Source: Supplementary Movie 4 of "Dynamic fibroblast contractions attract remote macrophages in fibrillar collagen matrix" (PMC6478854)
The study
The authors culture primary mouse bone marrow-derived macrophages (LPS-activated) with contractile mouse lung fibroblasts (myofibroblasts, MF) on thick gels of fibrillar collagen, and test which chemical or physical cues affect macrophage movement.

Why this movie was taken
It is a control in which culture medium is passed slowly over the co-culture (shear 0.5 N/m²) to skew or eliminate possible gradients of secreted chemicals. The left panel is phase contrast of the co-culture; an arrow labelled "MF position" marks the myofibroblast. No fluorescent marker is described. Coloured lines that appear over the left panel are not explained in the movie's description; they are probably tracks of individual macrophages, with colour used to tell cells apart. The right panel shows beads mixed in the medium, displayed side by side; its larger dark spots are not identified. Images are stated to be 5 min apart over 6 h, but the file has 199 frames, more than that implies, so time per frame is uncertain. No clock is printed. Scale bar (left panel) 100 µm.

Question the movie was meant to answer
How do macrophages move relative to the myofibroblast while medium flows over the culture?

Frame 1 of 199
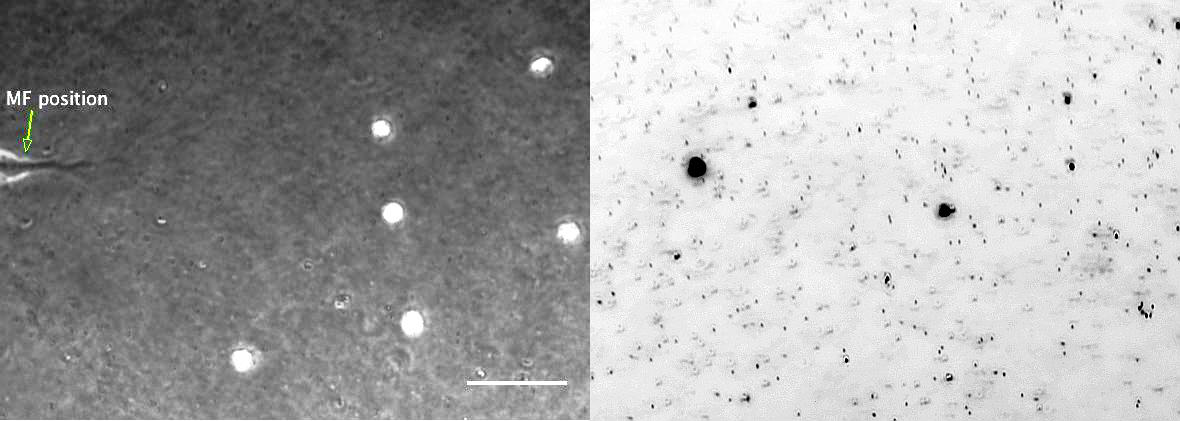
A contractile lung myofibroblast and six LPS-activated macrophages share a bed of fibrillar collagen, and the question is what information passes between them. The myofibroblast grips the fibres through integrin adhesions and pulls with actomyosin. In fibrous collagen, such pulling is known to align fibres and carry deformation many cell lengths, farther than in a uniform elastic gel. The same cell can also secrete chemoattractants, which macrophages sense through surface receptors. Flowing medium should sweep away or skew a soluble gradient while leaving forces in the attached matrix largely intact, so directed movement that persists would favour a physical cue, although factors bound to collagen or held within the gel could survive the flow.

At the start, the myofibroblast is already spread and polarised, its body at the field edge and a tapered process reaching into the gel toward the macrophages. The macrophages are compact, rounded and strongly refractile, with no clear protrusions, so they are probably only weakly spread on the collagen. They sit singly, roughly 250–500 µm from the process tip, too far for visible contact. The beads report the medium rather than the cells, and one frame cannot give flow direction or show whether any macrophage is moving.

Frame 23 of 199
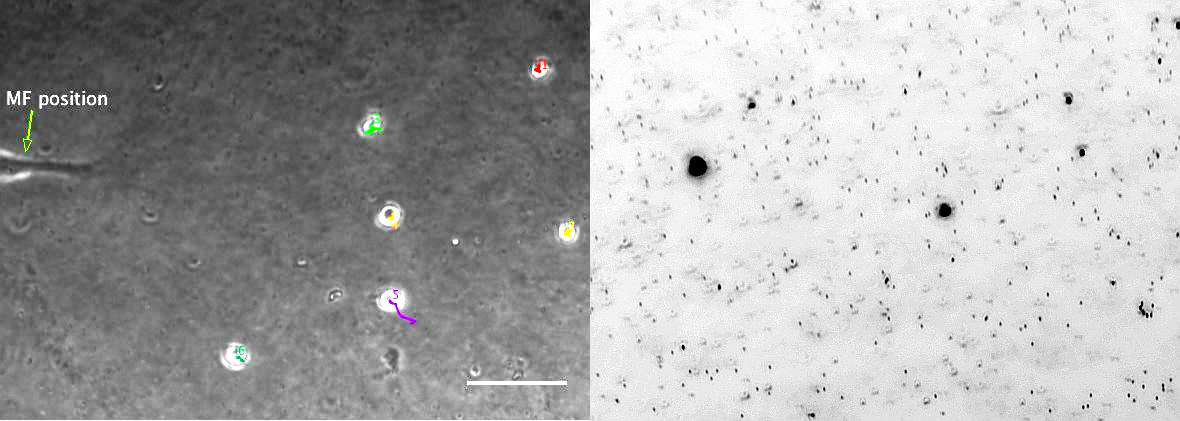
The macrophages respond unequally: one moves clearly while the others mostly jitter in place. The cell numbered 5 travels about 30 µm obliquely toward the myofibroblast's side. Most of that comes in the first half of the interval, then it stalls. Cells 3 and 6 shift only about 5–10 µm, also toward that side, and cells 1, 2 and 4 show almost no net movement. Passive drag by flow or a gel-wide drift should carry the neighbours together, so cell 5 is probably crawling by its own actomyosin activity, though a local collagen displacement or weak attachment remains possible.

Cell 6, nearer the myofibroblast, moves less than cell 5, so distance alone does not set the response. One mover cannot separate guidance from random motility. The myofibroblast keeps its extended process, but the collagen before it may already be yielding: a particle about 90 µm from the tip moves roughly 12 µm toward it, while debris two to five times farther away moves 6–8 µm. The free beads step along one oblique heading, away from the myofibroblast's edge if both panels share an orientation, so cell 5 does not travel downstream.

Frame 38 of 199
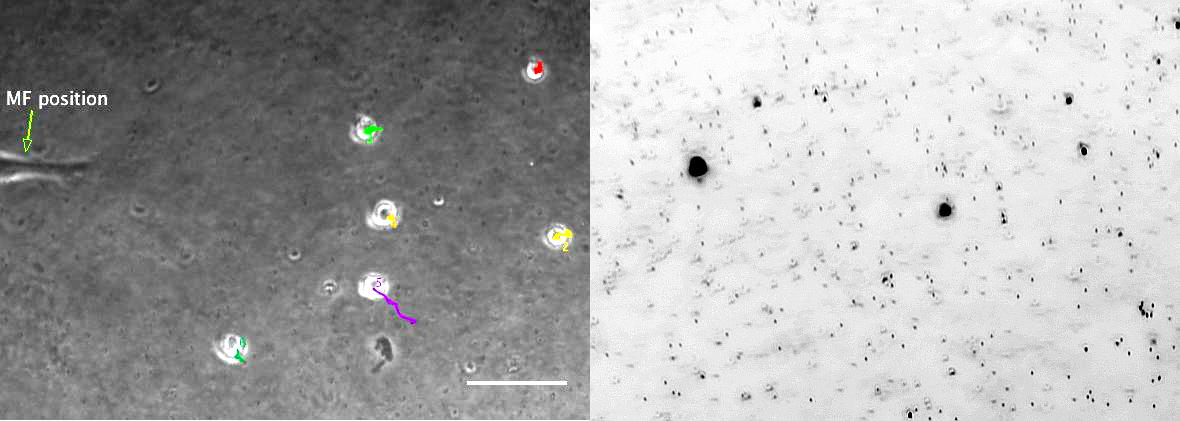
Cell 5's stall was only a pause: it crawls again along almost the same oblique line, another 20–25 µm toward the myofibroblast's side, steadily at first and slowing near the end. Holding one heading through a pause suggests a polarity that outlasts each burst of movement, although a random walker can also keep its direction this long. Cell 2, the farther macrophage level with cell 4, makes a short step of about 10 µm the same way, then mostly holds.

The smaller shifts of cells 1, 3, 4 and 6 are weak evidence of crawling, because debris moves by similar amounts. That debris movement has its own pattern: about 16 µm for the particle nearest the myofibroblast's process, 9 µm at 230 µm and 6 µm beyond 400 µm. Stage drift would move all of it equally, and the beads stream away from the myofibroblast's side, so the collagen is probably being drawn in by the myofibroblast. Cell 5 clearly exceeds this background, which favours active migration. The myofibroblast's process does not visibly shorten, so it may pull by reeling in fibres rather than by retracting.

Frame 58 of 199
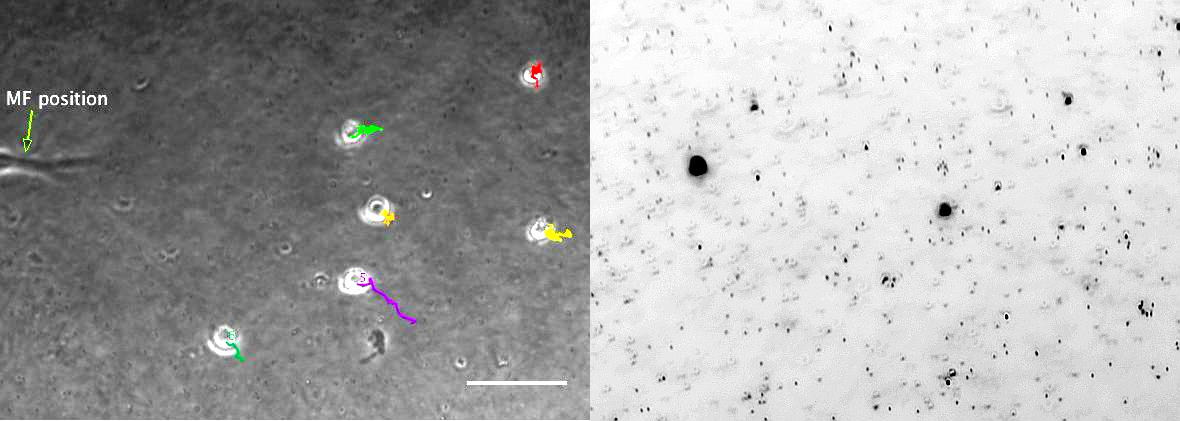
Cell 2 now joins cell 5 in moving toward the myofibroblast's side, while most other macrophages are carried with the collagen. Cell 2, one of the farthest, ends about 19 µm nearer after several back-and-forth steps, twice the shift of debris at a similar distance. Cell 5 moves less than before, about 20 µm, and turns more directly toward the myofibroblast's side. Cell 3 advances about 13 µm, little more than the 10 µm of debris, so crawling is not clear for it. Cells 4 and 6 move no farther than their surroundings, and cell 1 shows no net approach.

The particle nearest the myofibroblast's process is drawn in by about 18 µm, again well beyond the 10 µm of distant debris. The process tip itself holds its place and starts to fork, so stage drift cannot account for the closing gap. The myofibroblast is probably hauling collagen toward its tip through its adhesions, which would give the macrophages both a passive ride and a mechanical cue. The shared ride must be subtracted before their steps are read as guidance.

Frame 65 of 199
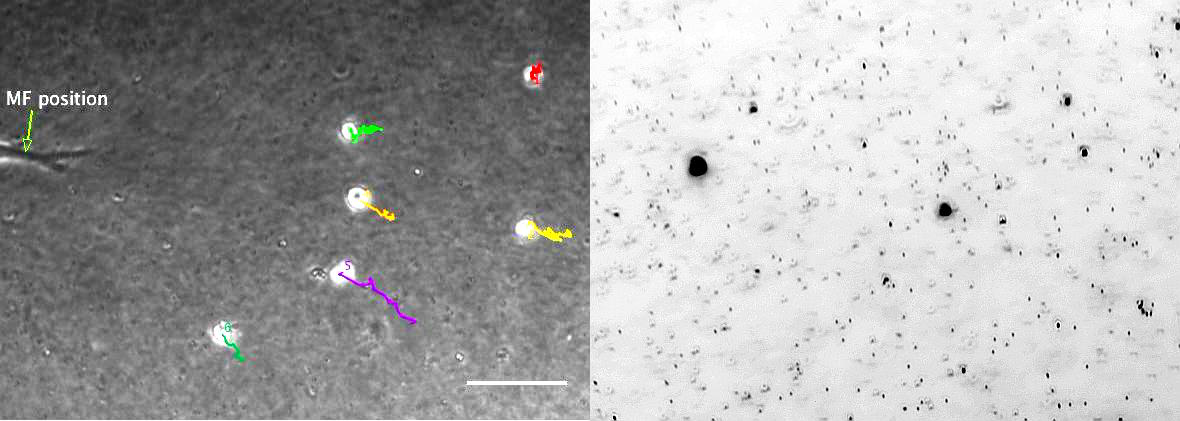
Cell 4, nearly stationary until now, makes the strongest response, advancing abruptly about 18 µm toward the myofibroblast's side in the last step. Its neighbours and a nearby debris particle hardly move in that step, so neither drift nor a gel-wide pull explains it. Probably its actomyosin contracted as rear adhesions released, although a local slip remains possible. Cell 2 gains about 13 µm more, while cell 5 gains about 13 µm early and then stalls again. Cells 1, 3 and 6 show little net approach.

Macrophages thus seem to switch between holding and stepping, each on its own schedule but with a shared bias. A flow-resistant cue from the myofibroblast could set that bias. Downstream drag is a poor explanation, because the beads stream obliquely away from the myofibroblast's edge if the panels share an orientation, though cells crawling against or across flow are not excluded.

Debris also shifts about 9 µm sideways together as focus is reset, a step that fits stage or gel movement and hardly alters the distance along the process. The myofibroblast's process stays extended with a clearer fork, which may partly reflect focus.

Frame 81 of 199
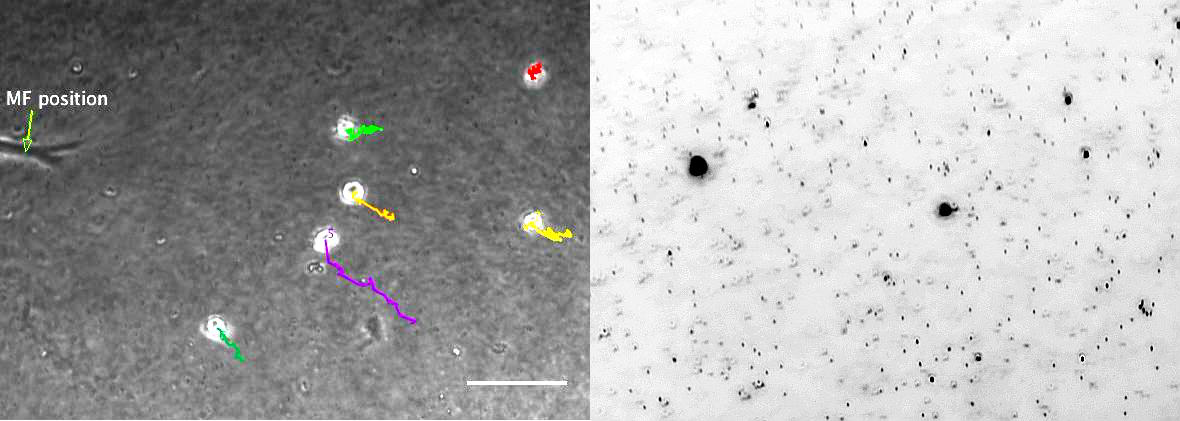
Cell 5 again makes the largest move and breaks from its old heading. After creeping 10–15 µm toward the myofibroblast's side, it jumps roughly 20 µm near the end, turning around 50° off the direct line to the process tip. The debris clump beside it and cell 4 barely move in that jump, so active crawling or sudden release of a rear adhesion is likelier than drift. The clump had sat on its myofibroblast-facing side, so the cell may have steered around it.

Cell 2 reverses, backing about 8 µm away early and staying there while debris ends slightly toward the myofibroblast. This weakens my earlier "shared bias": any guidance only biases a wandering motility, and uniform drag cannot explain both cells. Cells 1, 3, 4 and 6 do little that the debris does not also do.

The myofibroblast's forked tip draws back by about 8 µm, and the particle facing it follows by about 7 µm along the process axis, against 3–4 µm for debris farther off. Tip and matrix moving in together fit contraction of a process still gripping its fibres, although a small focus effect on the tip cannot be excluded.

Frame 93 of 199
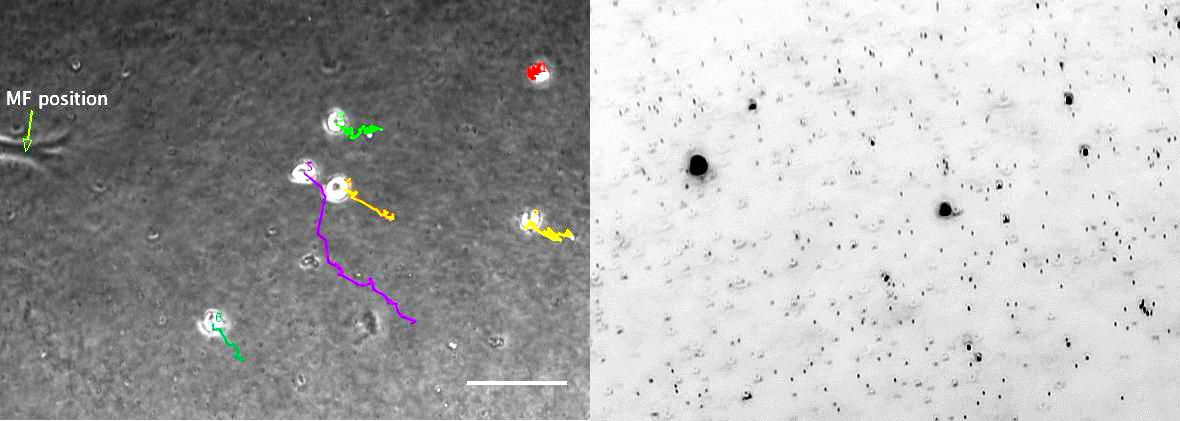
Cell 5 moves in large bursts again, but its biggest one carries it to another macrophage rather than to the myofibroblast. Within about three frames it covers some 45 µm to the flank of cell 4, which barely moves meanwhile. The jump brings it only modestly nearer the process tip. The two margins appear to touch for several frames while cell 5 nearly stalls. It then pulls away by about 20 µm toward the myofibroblast's side, less round than before, probably through actomyosin contraction with a protruding front. Attraction to a neighbour, a fibre leading that way or chance could explain the detour.

Cell 4 gains roughly 15 µm, mostly late, against about 9 µm of debris shift. Cells 1, 2, 3 and 6 do not clearly exceed that background.

The myofibroblast's tip draws back by a further 9 µm or so, and the particle facing it is pulled in about 13 µm, against 9 µm and 7 µm for debris farther away. The collagen is therefore still converging on the process, most strongly close to it. A small bright particle, probably not a cell, travels over 50 µm obliquely toward the myofibroblast's side in separate steps, across the heading of the beads, so simple drift with the medium does not explain it.

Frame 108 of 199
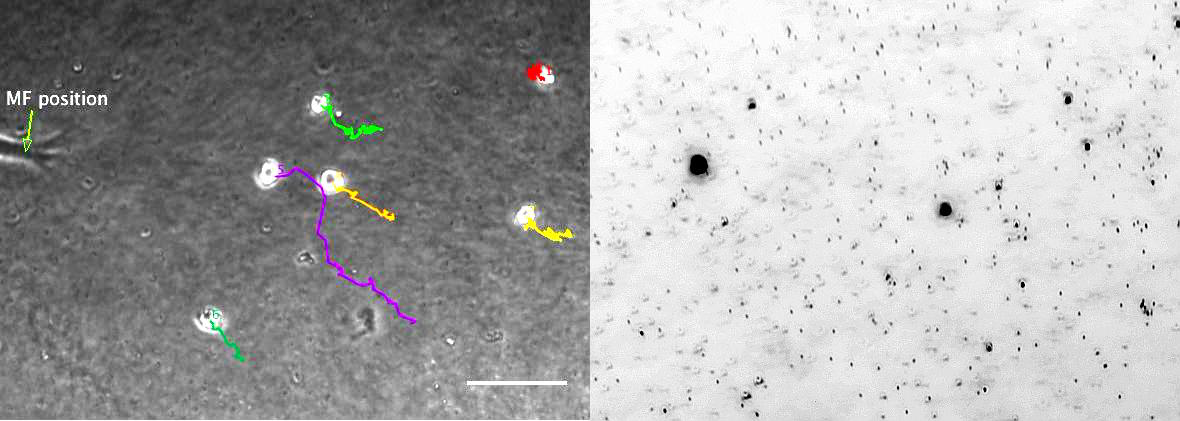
Cell 5 leaves its neighbour and turns onto a heading close to the direct line to the myofibroblast's process tip, ending roughly 200 µm short of it. It covers about 35 µm by steady crawling rather than one jump, with most progress in the second half, while the debris clump shifts only about 5 µm. Its contact with cell 4 was therefore only a detour. The renewed approach fits guidance by a cue that survives flow, probably sensed through its grip on collagen. Drag should carry it the other way if the bead panel shares this orientation, although crawling against flow remains an alternative.

Cell 3 weakens a simple homing account. Early on it steps about 13 µm sideways, across the direction of the myofibroblast, and then edges about 10 µm toward the myofibroblast's side. A local fibre may have steered it. Cell 4 makes a similar mostly sideways step late, of about 10 µm. Cells 2 and 6 do not clearly exceed the background shift, and cell 1 makes no approach.

The myofibroblast goes on shortening its forked tip, by about 7 µm here, and the particle facing it moves in 11 µm against 4–6 µm for debris farther away. A matrix strain centred on the process is thus present while cell 5 homes in on it.

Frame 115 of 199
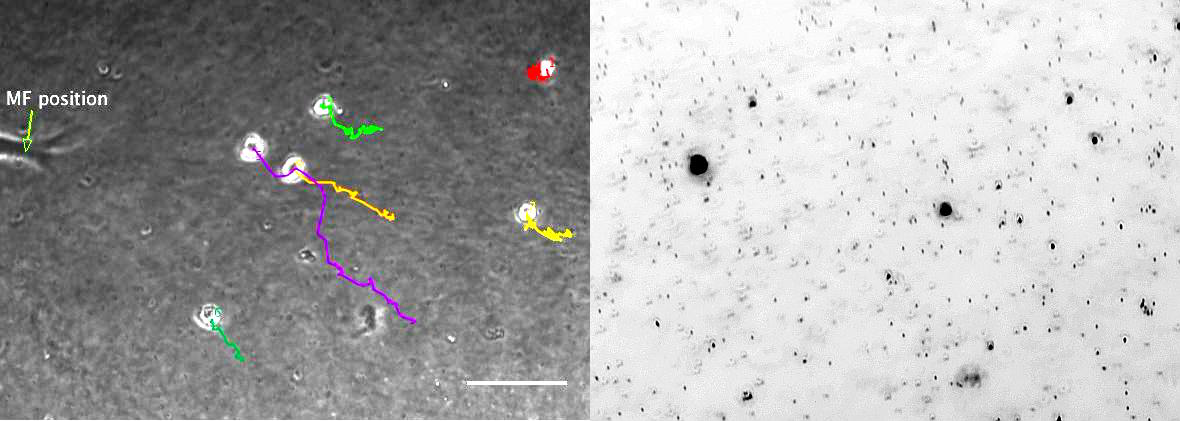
Cell 4 now commits to the approach, covering about 40 µm along a heading close to the direct line to the myofibroblast's process tip. It holds almost still at first, then moves in two large steps and slows. Debris everywhere shifts no more than about 3 µm and cells 1, 2 and 6 gain almost nothing, so active crawling is far likelier than gel-wide displacement or uniform drag.

Cell 5 moves about 30 µm, but mostly across the direct line, getting only about 20 µm nearer the tip before it stalls. Cell 4 makes its later step during that stall, so the two are not simply carried together. Cell 4 ends on ground cell 5 crossed earlier, without touching it. A shared fibre, collagen altered by cell 5 or attraction to cell 5 could explain this, as could a common cue from the myofibroblast or chance.

Cell 3 slips back a few micrometres. The myofibroblast's fork stays drawn back, but the collagen near it has almost stopped moving in, so these steps follow a strained matrix rather than ride on a moving one. The macrophages also move toward the side from which the beads stream away, which makes simple drag unlikely if the panels share an orientation.

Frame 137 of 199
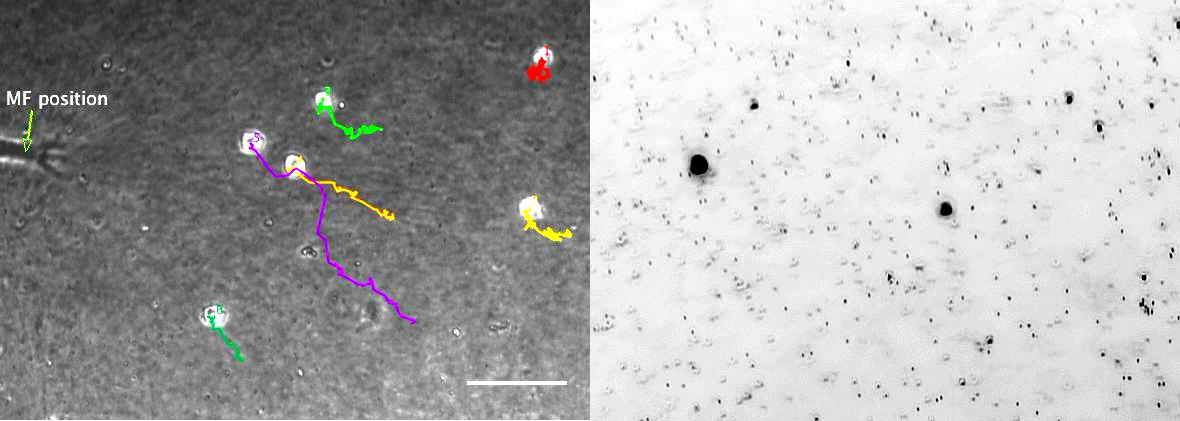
The two macrophages that had been approaching the myofibroblast, cells 5 and 4, now stop advancing, and the collagen stops moving in as well. Cell 5 sits about 190 µm short of the process tip with cell 4 some 45 µm behind it, and each shifts no more than nearby debris. Both remain compact and refractile, so their grip on collagen may hold while the cycle of protrusion and rear release pauses, though neither adhesion nor actin is visible. The particle before the tip gains only a few micrometres, and debris farther off slides slightly outward. If the macrophages read moving or tightening collagen, the halt of that movement could be why they stopped, but the coincidence is a single case.

The cells may equally be between bursts. Free beads keep changing position while larger spots and a bead clump stay put, so flow continues in that panel, although the panel may not be recorded in step with the cells. Cells 2, 3 and 6 make no clear advance, and cell 1 drifts roughly 8 µm beyond the background, across rather than toward the myofibroblast. The myofibroblast's fork stays short, divided into several prongs; its outline changes with focus.

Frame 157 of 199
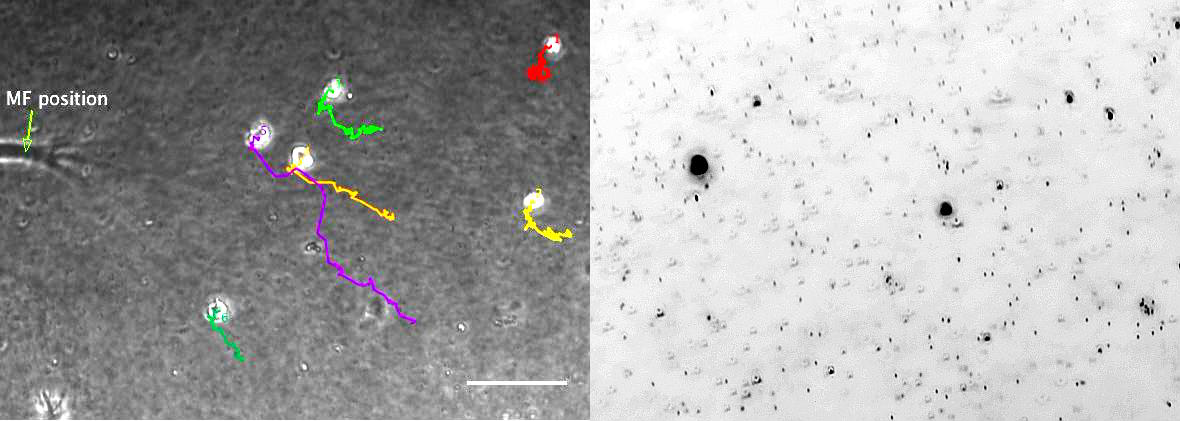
The pause in the macrophages' approach continues, and their small backward shift is probably not active retreat. All six end roughly 7–15 µm farther from the myofibroblast's process tip or off to the side. They move gradually and in nearly the same oblique direction, and several pieces of debris move 6–7 µm the same way. If the myofibroblast had relaxed and let the collagen recoil, the displacement should shrink with distance, yet distant cell 1 moves at least as much as nearby cell 5. Stage or whole-gel drift therefore fits better. It differs from the earlier convergence, in which matrix close to the process moved most. The shift also lies along the beads' heading, so gentle pushing by the flow is possible.

The myofibroblast's prongs lengthen by about 25 µm, more than the common shift, so the process is probably protruding again, although focus also changes.

Cells 5 and 4 keep most of the ground they gained, roughly 45 µm apart, as expected if they remain attached and are crawling little.

A spiky, refractile cell comes into view at the field's lower edge, farther than the common shift alone would carry it. It may be another fibroblast rounding up or an activated macrophage, and it could be a second source of cues.

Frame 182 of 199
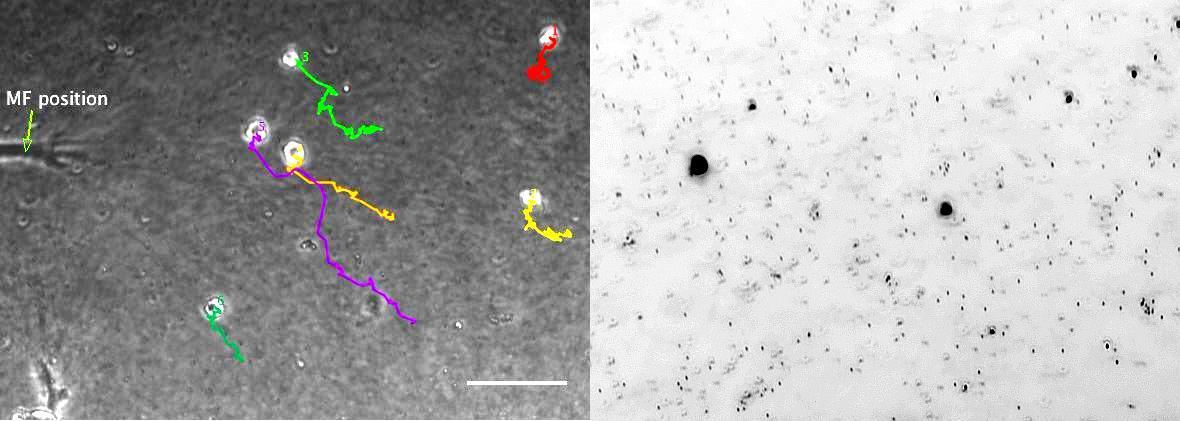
Cell 3 breaks the pause among the macrophages, but it travels alone and only partly toward the myofibroblast. It barely moves at first, then covers about 45 µm in a few quick steps in mid-interval and nearly stalls. A small particle that lay beside it stays behind, and cells 4 and 5 hold position, so active crawling, probably with actomyosin-driven release of the rear, fits better than drag or gel drift. Its heading is roughly 50° off the line to the process tip, so it gains only about 25–30 µm of approach beyond background. A local fibre, a sideways push by the flow or random steering could add to any guidance.

The other macrophages hardly exceed a common shift of about 5 µm, which partly reverses the previous one and supports drift. The myofibroblast shows no clear contraction.

The spiky cell at the lower edge extends a broad, branched process into the field, so it is actively spreading; my earlier idea of a fibroblast rounding up now looks unlikely. Rounded, refractile cells, macrophage-like in outline, come into view at its base from about mid-interval. They may have gathered on it, or drifted into view. Cell 6, the nearest tracked macrophage, does not turn toward it.

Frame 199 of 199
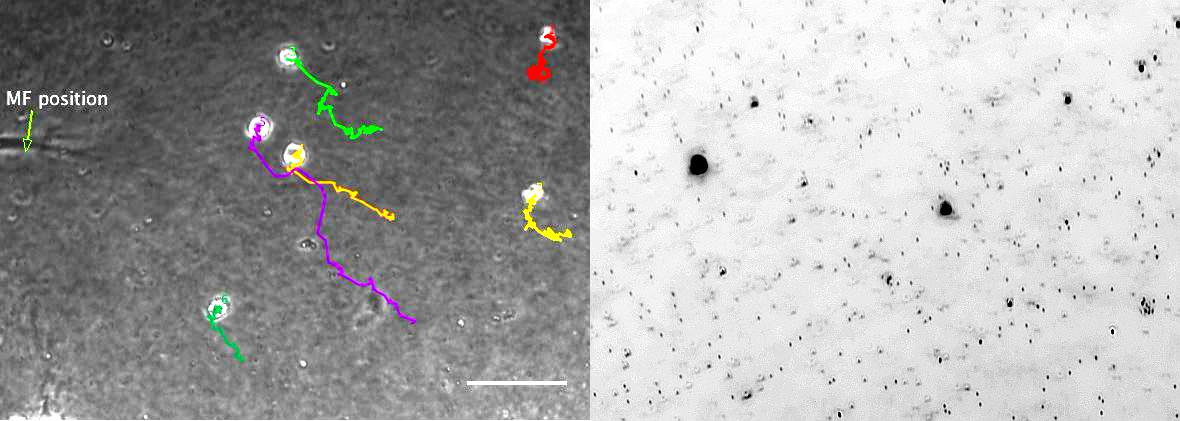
The macrophages end the movie in another hold. Each shifts only a few micrometres, no more than debris, so cell 3's last burst has stopped short of the myofibroblast. The spiky cell at the lower edge withdraws its process by roughly 40 µm, mostly in a few frames early in the interval, while a bright particle just ahead of it hardly moves. That suggests retraction after adhesion release rather than drift. The myofibroblast's fork blurs, so contraction cannot be judged.

One dark spot in the bead panel creeps steadily along the beads' own heading while larger spots and the bead clump stay put. It fits an aggregate rolling slowly in the flow.

Over the whole movie, five of six macrophages finish nearer the starting position of the process tip. Cell 5 gains about 190 µm, cell 4 about 100 µm, cell 3 about 70 µm and cell 1 nothing. Cells 2 and 6 gain about as much as nearby debris and were probably carried by collagen drawn toward the myofibroblast. Approach by crawling, under flow and within a converging matrix, fits a matrix-borne cue, probably sensed through adhesions. A sideways shift common to cells and debris also contributes. Without a no-myofibroblast comparison the cue remains unproven here.

